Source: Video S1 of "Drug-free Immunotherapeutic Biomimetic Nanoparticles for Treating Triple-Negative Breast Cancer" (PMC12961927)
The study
The authors build MPsomes, liposomes about 100 nm wide that carry membrane proteins from the mouse macrophage line J774A.1, and compare them with plain liposomes in cell culture and in mice with breast tumours.

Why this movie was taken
It is the flow chamber assay. Mouse vein endothelial cells grown in a channel slide were left untreated ("wo LPS") or inflamed with LPS (100 ng/mL, 24 h). Medium carrying J774 macrophages (0.3 × 10^5 cells/mL) and 1 mM nanoparticles was pumped over them at 0.53 mL/min to imitate flow in tumour vessels. Blue: endothelial nuclei (Hoechst). Green: endothelial membranes (WGA-AF488). Red: rhodamine-labelled nanoparticles. Magenta/purple: DiD-labelled macrophages. Four panels: liposomes left, MPsomes right; without LPS top, with LPS bottom. Spinning disk confocal, 37 °C; the text gives one image every 3 min for 1 h, but no clock is printed and the match between movie frames and these time points is not certain. Scale bars 100 µm.

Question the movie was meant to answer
How do macrophages behave over untreated and LPS-treated endothelial cells under flow, with each type of nanoparticle present?

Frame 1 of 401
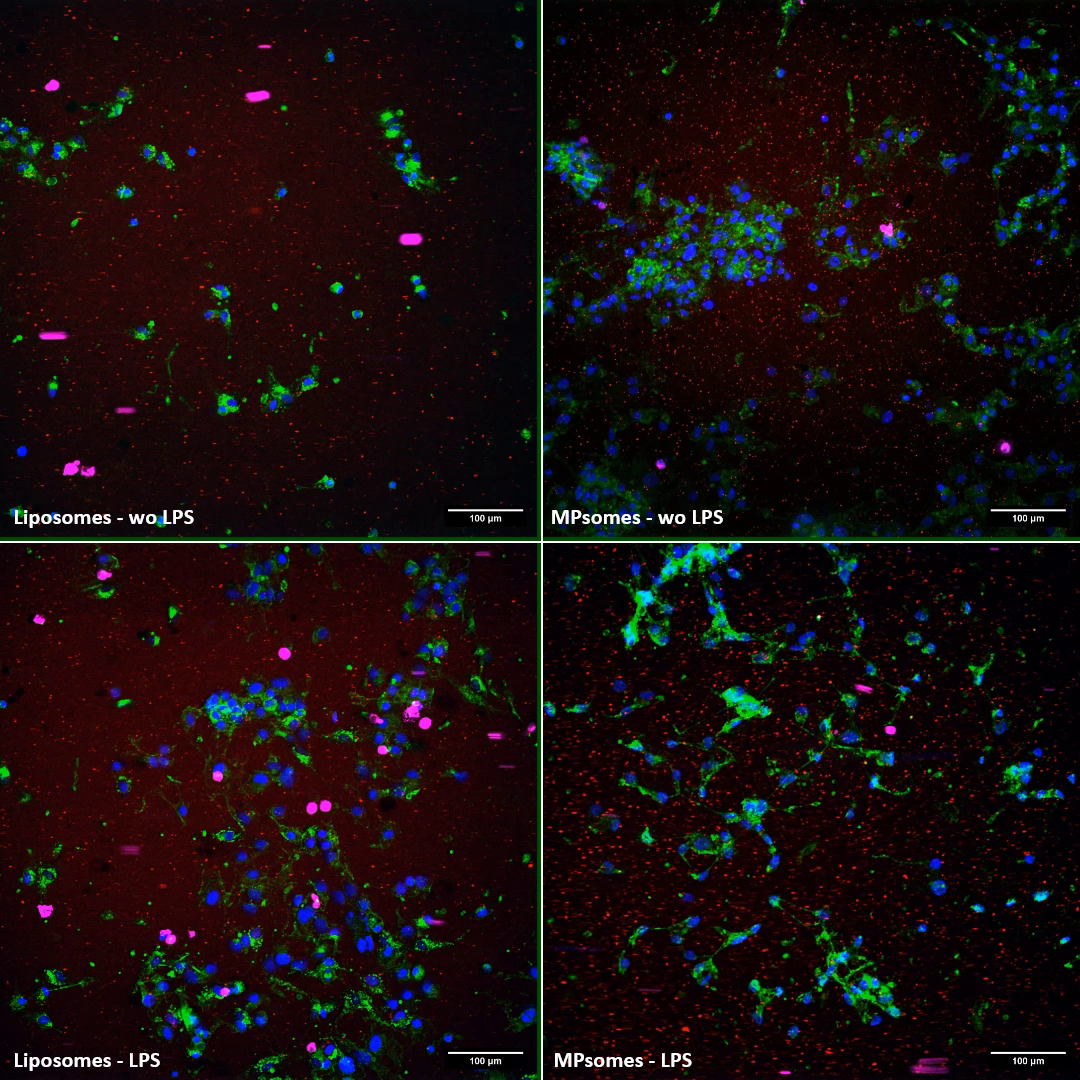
This system models how circulating macrophages catch on a vessel wall. In other work, LPS acts through TLR4 and NF-κB to make endothelial cells display selectins, ICAM-1 and VCAM-1. Selectins slow passing leukocytes, and integrins such as LFA-1, Mac-1 and α4β1 then hold them against shear. MPsomes carry macrophage membrane proteins, so they might compete for the same docking sites, whereas plain liposomes should not. The movie can show whether macrophages stop, but not which molecules hold them.

The endothelium is not a sealed monolayer in any panel. The cells form islands and thin strands with bare substrate between them, sparsest in the untreated liposome channel, so a macrophage could also stick to exposed substrate, and cell density differs along with treatment. Flow is already running: some DiD-labelled macrophages smear into streaks along one axis during the exposure, and many nanoparticle specks are short dashes parallel to them. Compact, unsmeared macrophages are moving slowly or have stopped. They are most numerous over LPS-treated cells with liposomes, several on or beside endothelial clusters, while the LPS channel with MPsomes has few. That fits inflamed endothelium capturing macrophages and MPsomes perhaps interfering, but one frame cannot separate firm adhesion from slow rolling, or a treatment effect from unequal starting conditions.

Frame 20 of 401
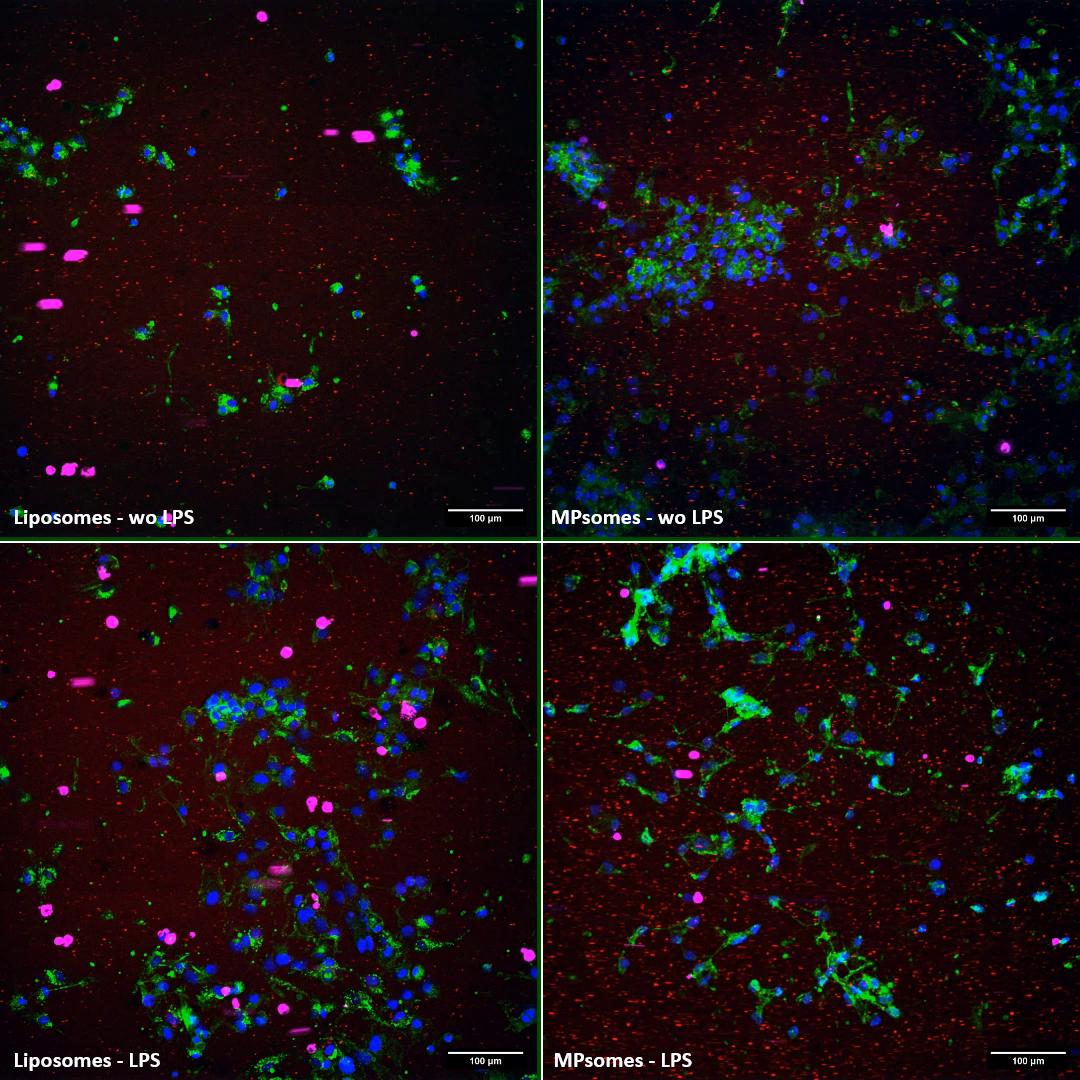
Shear is now separating macrophages that are bound from those only passing. Over LPS-treated endothelium with liposomes, about a dozen DiD-labelled macrophages have held their places while the flow carried streaked neighbours away, which points to firm adhesion, probably through integrins, rather than rolling. Roughly half a dozen more compact cells have joined them, so capture is outpacing loss. Several newcomers sit on bare substrate, so endothelial receptors cannot explain every stop.

With MPsomes and LPS, the one clearly compact macrophage has gone and several others appear, mostly in gaps between endothelial strands. Macrophages can therefore slow here too, which weakens my earlier hint of interference; whether these cells stay is the real test.

Without LPS, the few attached macrophages persist with MPsomes, even as longer particle dashes suggest the flow has picked up, and none clearly join. With liposomes most macrophages still stream past, but one has lodged beside an attached pair, perhaps through macrophage-to-macrophage contact.

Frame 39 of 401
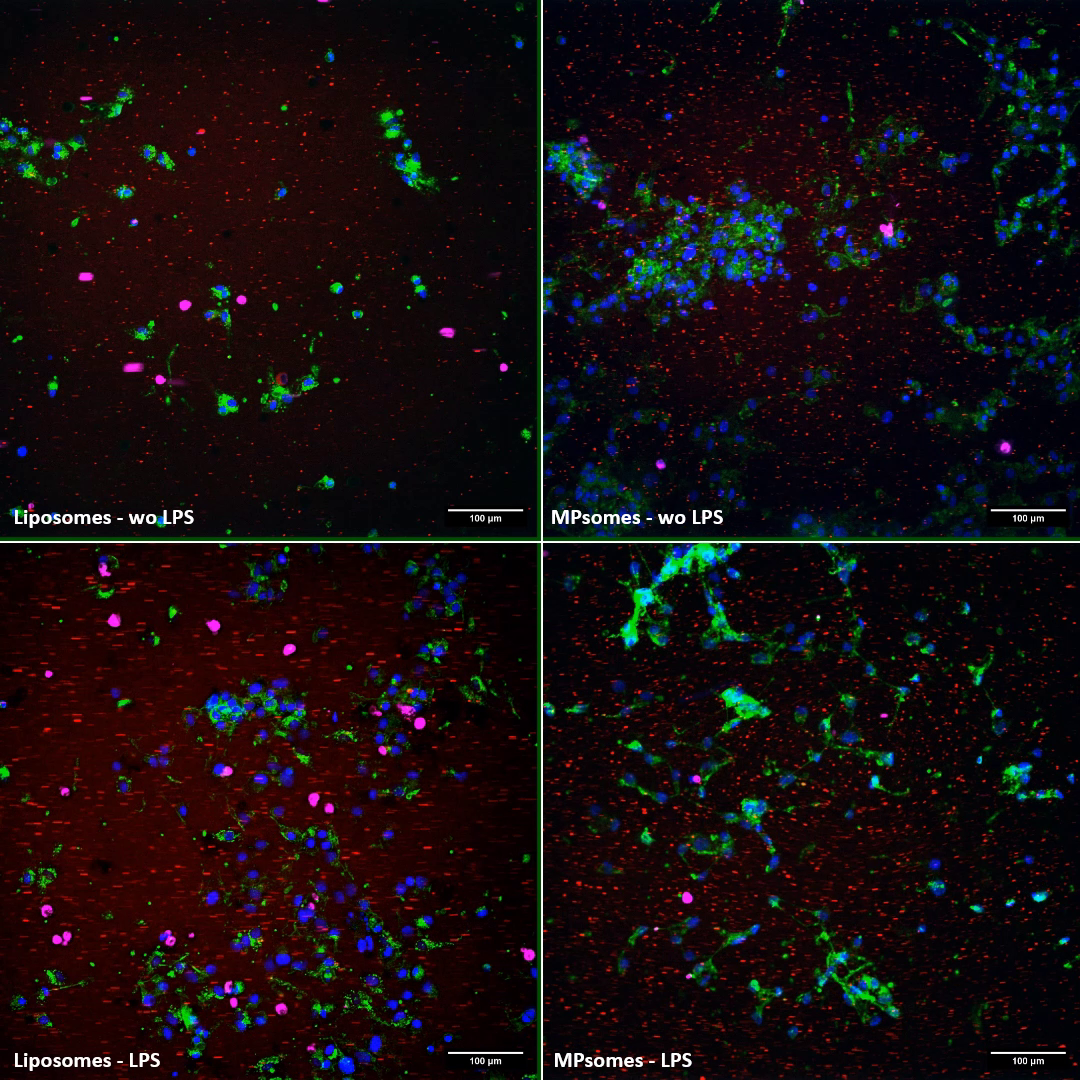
Adhesion strength now separates the channels more clearly. On LPS-treated endothelium with liposomes, most DiD-labelled macrophages keep their places, including the pair among the endothelial clusters, even though longer nanoparticle dashes suggest faster flow. That fits integrin bonds strong enough to resist shear, and leaves most of the earlier captures in place.

With MPsomes and LPS, most of last interval's newcomers have gone, although particle dashes there are no longer than before. One compact macrophage remains near its old site, about 13 µm along the flow axis, which could be crawling, slow rolling or a replacement. Macrophages can therefore pause here but mostly fail to arrest. This revives the interference idea, though sparse endothelium or unequal macrophage supply could do the same.

Without LPS, the attached trio on bare substrate is absent from the liposome channel, while new cells pause near endothelial clusters. Three neighbours lost together suggests that a weakly held group detached, but one image cannot show the detachment, so reversible contact is only probable. With MPsomes the same few macrophages persist with unchanged outlines and none clearly join, so LPS may not be required for holding.

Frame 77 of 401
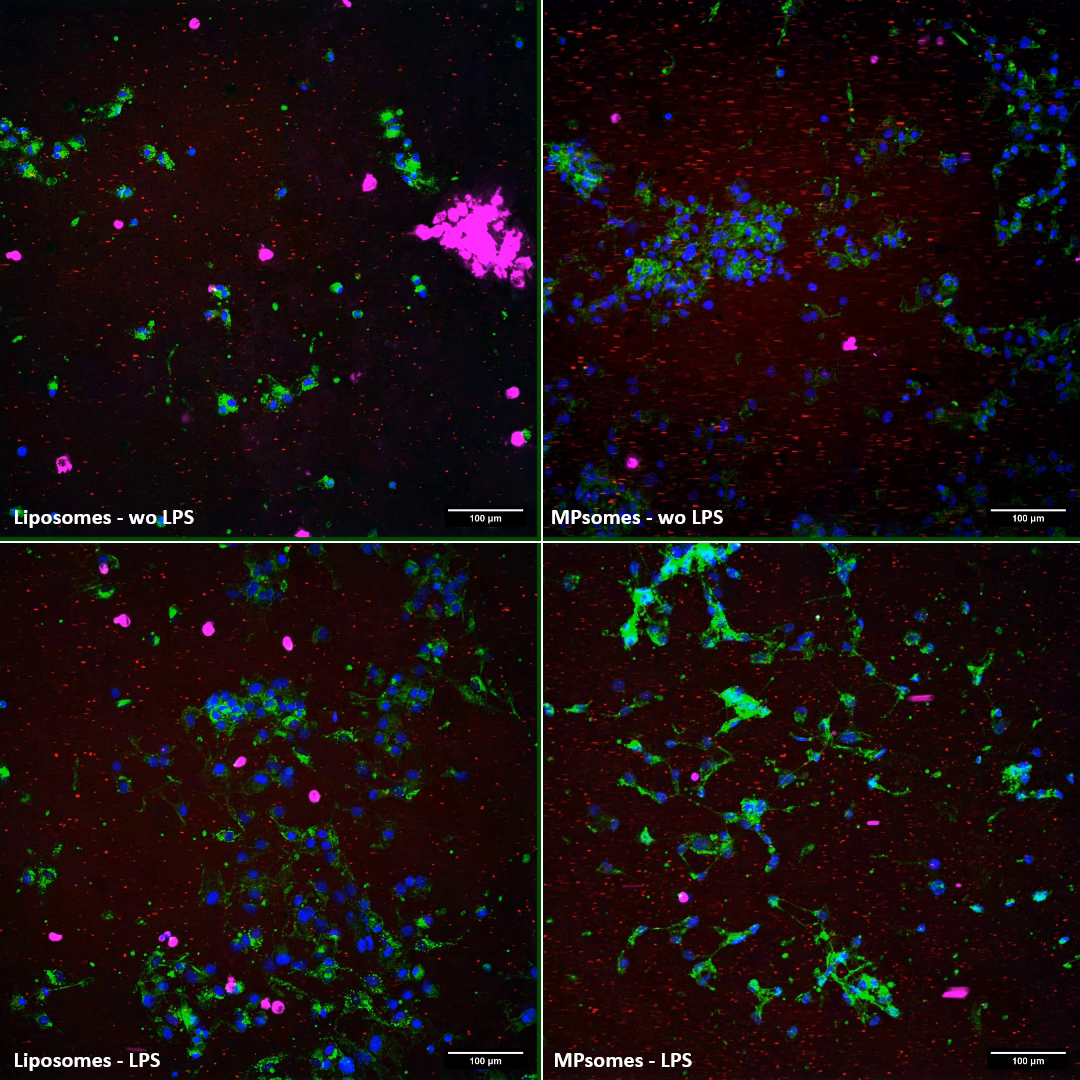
Macrophage adhesion is proving reversible, even on inflamed endothelium. Over LPS-treated cells with liposomes, the DiD-labelled macrophages first hold, then fall from about 23 to ten, losing the group among the endothelial clusters, although nanoparticle dashes are now shorter. My firm-adhesion reading was therefore too strong: many bonds were probably transient, perhaps broken by a flow surge or collision between images.

Without LPS, the long-held macrophages with MPsomes reappear in the same arrangement and with the same outlines, but turned by a quarter turn over endothelium that has not turned. Attached cells cannot do that, so the DiD image was probably rotated in display, and these cells have not visibly detached. With liposomes, a clump about 150 µm across, with rounded macrophages at its rim, appears in a single step. J774 cells readily clump, so it was probably carried in ready-made, and it cannot count as many independent adhesion events. With DiD images unreliable in the neighbouring channel, its time and place need independent support.

With MPsomes and LPS, two compact macrophages have kept nearly the same places while others streak past. Arrest is rare here but possible, arguing against complete blockade.

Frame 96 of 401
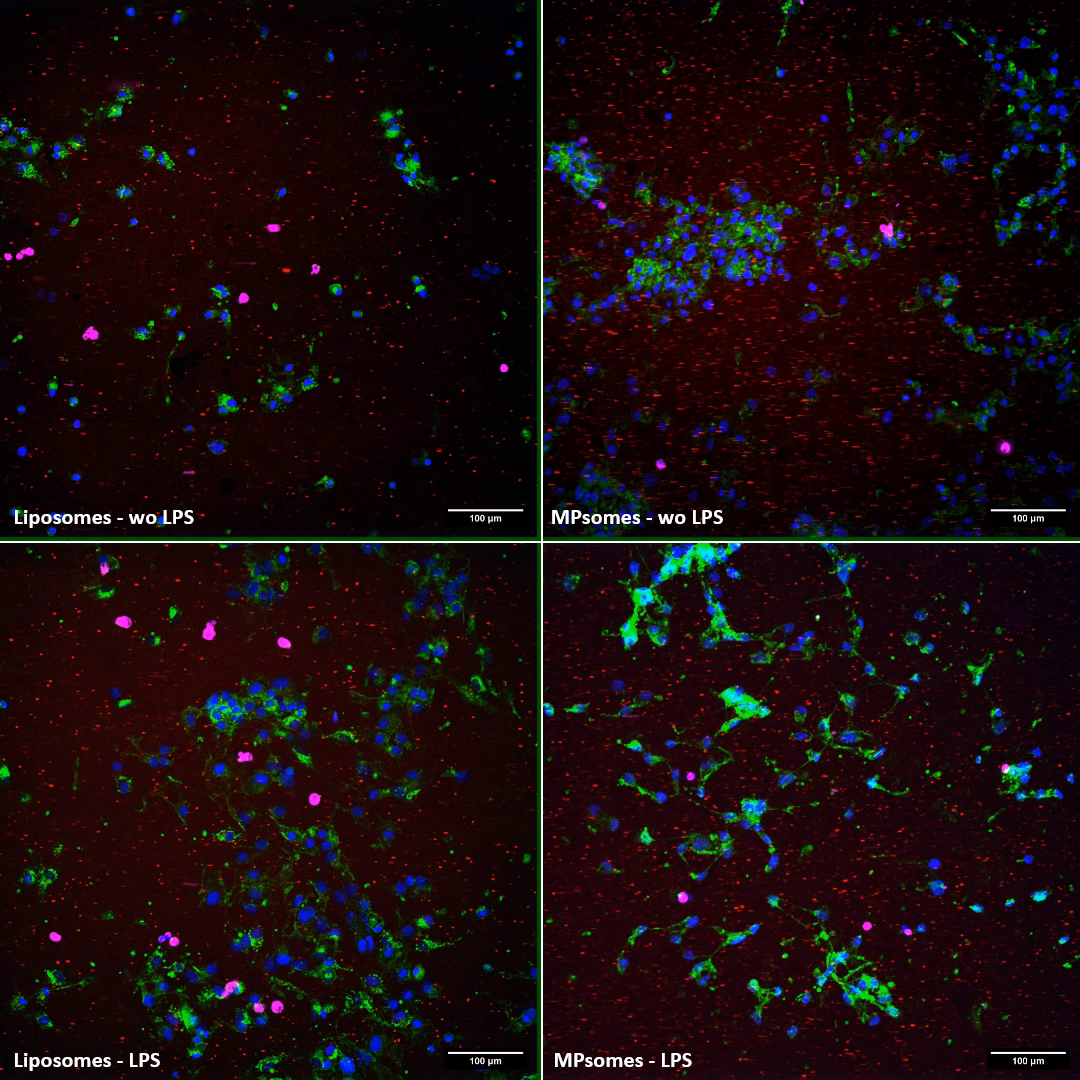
Retention now shows with and without LPS. With liposomes and LPS, nearly all of the ten or so DiD-labelled macrophages remain, so my last reading of mostly transient bonds went too far: those that survived the earlier loss look firmly held. Several have shifted by about 10 µm or less, in differing directions, and some have become lobed. That argues against passive rolling and suggests integrin-anchored cells reshaping or crawling, though clustering of neighbours is possible.

With MPsomes and LPS, the same two macrophages hold and a few newcomers pause, one beside an endothelial cluster. Few arrest, but those that do can stay, so any interference may act on capture more than on holding.

Without LPS, the macrophages with MPsomes are back in their first orientation, at exactly the sites they held before the rotated image. They probably never left; because their outlines do not change at all, they may be inert cells, or one exposure shown repeatedly. In the liposome channel the clump and most single macrophages are absent from the DiD image. Unfamiliar Hoechst-labelled nuclei appear, a group of them at one edge of the clump's former place. They may belong to macrophages or to resettled endothelial cells, so the clump's release is not proven.

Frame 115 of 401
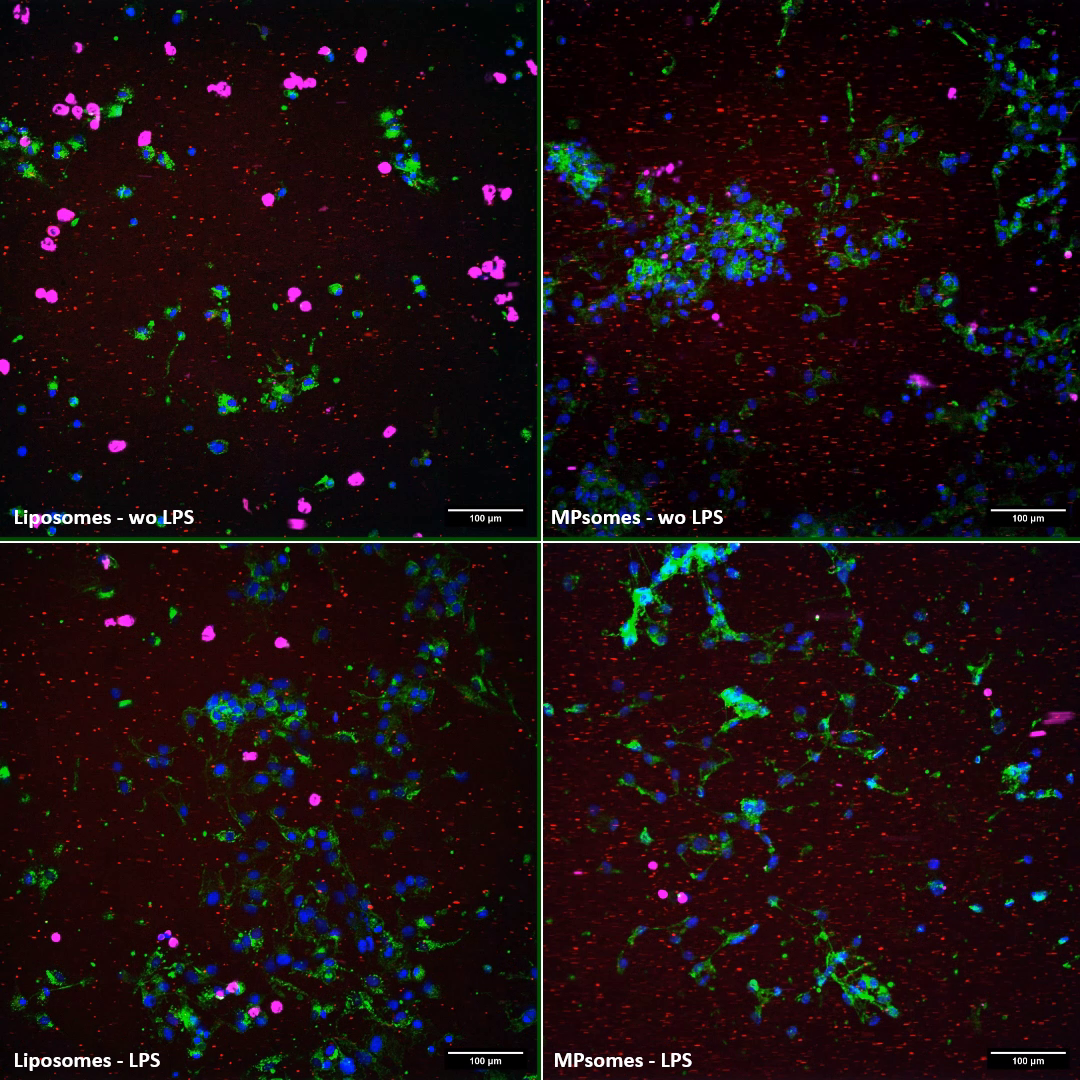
Macrophages seem to flood the untreated liposome channel: DiD-labelled cells rise from about seven to more than thirty in one step, while none of the earlier ones clearly keeps its place. Many are compact, in pairs or small groups, and often on bare substrate, although nanoparticle dashes remain short. A pulse of delivered cells sticking to substrate and to each other could do this. However, three of the groups lie exactly over dim Hoechst-labelled nuclei that were already there one image earlier without any DiD. Those macrophages had therefore probably settled before, and the DiD images may be out of step with the other channels, as one was rotated with MPsomes. Attachment without LPS is likely; a sudden flood is not established.

With liposomes and LPS, nearly all of the dozen or so macrophages stay, with only small shifts and few newcomers.

With MPsomes and LPS, only one earlier macrophage clearly holds; two others now sit close by, perhaps caught through cell-cell contact. At least one of the two I called held has therefore gone. With MPsomes but no LPS, the few macrophages are replaced by about fifteen mostly small, dim DiD-labelled bodies, perhaps fragments, at sites that match none before.

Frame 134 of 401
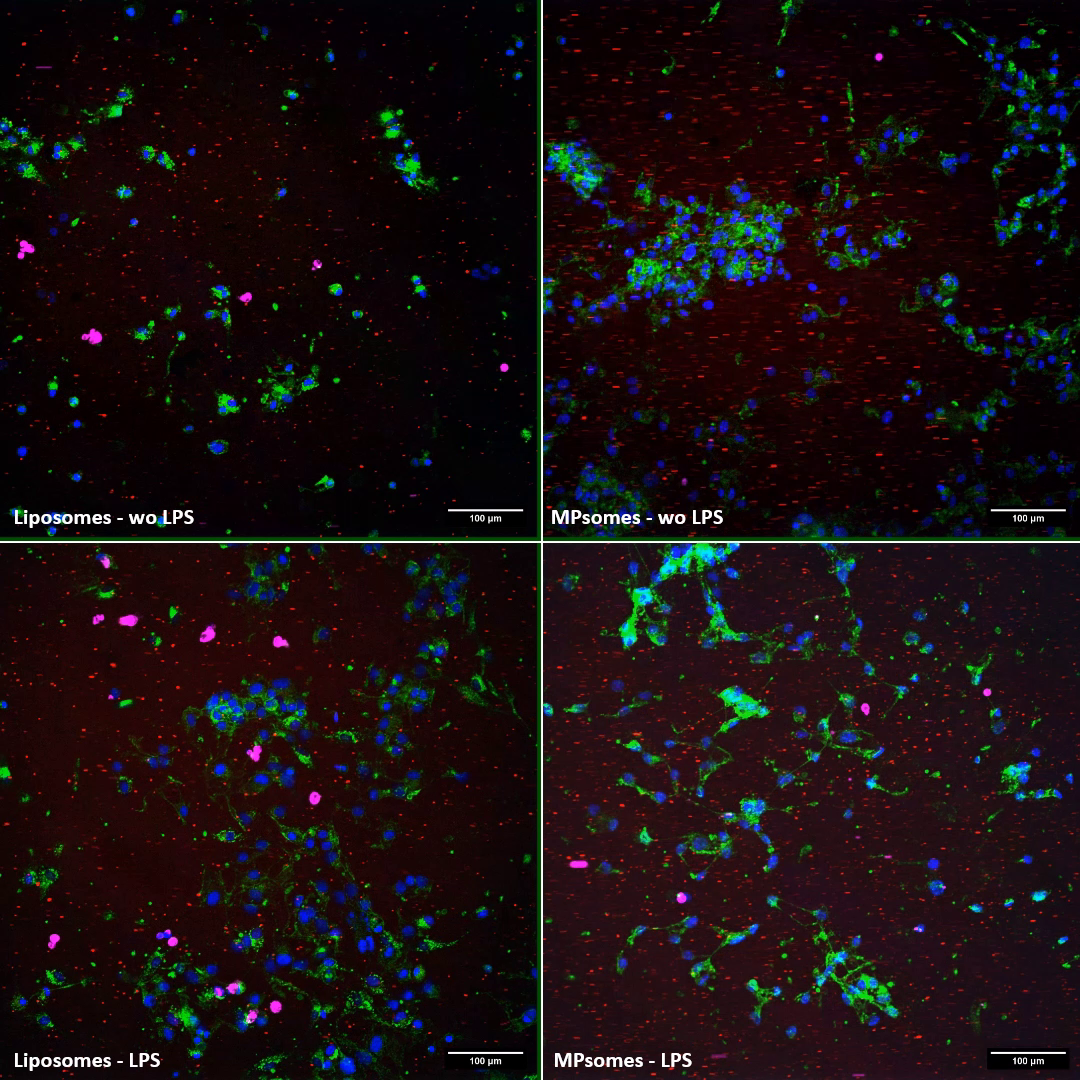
The macrophages of the untreated liposome channel are back where they stood two images ago. All five DiD-labelled bodies lie within 10 µm of sites occupied at frame 96, and the thirty or more of the last image are absent. Cells could hardly clear out for a crowd and then regain the same sites, so the crowd probably belongs to another moment and was inserted out of step. It is not evidence for mass capture followed by mass release. The endothelial islands stay, and the faint nuclei remain where some groups were, so macrophages may still sit there without their DiD image. With MPsomes but no LPS, the compact bodies are absent and one new cell appears, which carries the same uncertainty.

With liposomes and LPS, all of the dozen stay and a few join. Several change outline or shift slightly, and neighbours in one pair move about 20 µm further apart. That fits anchored cells probably remodelling their actin and crawling, more than passive clustering.

With MPsomes and LPS, two macrophages hold, one beside an endothelial strand and one in a gap, while the latter's two neighbours are lost. LPS seems to favour retention, though the uneven endothelium remains a confounder.

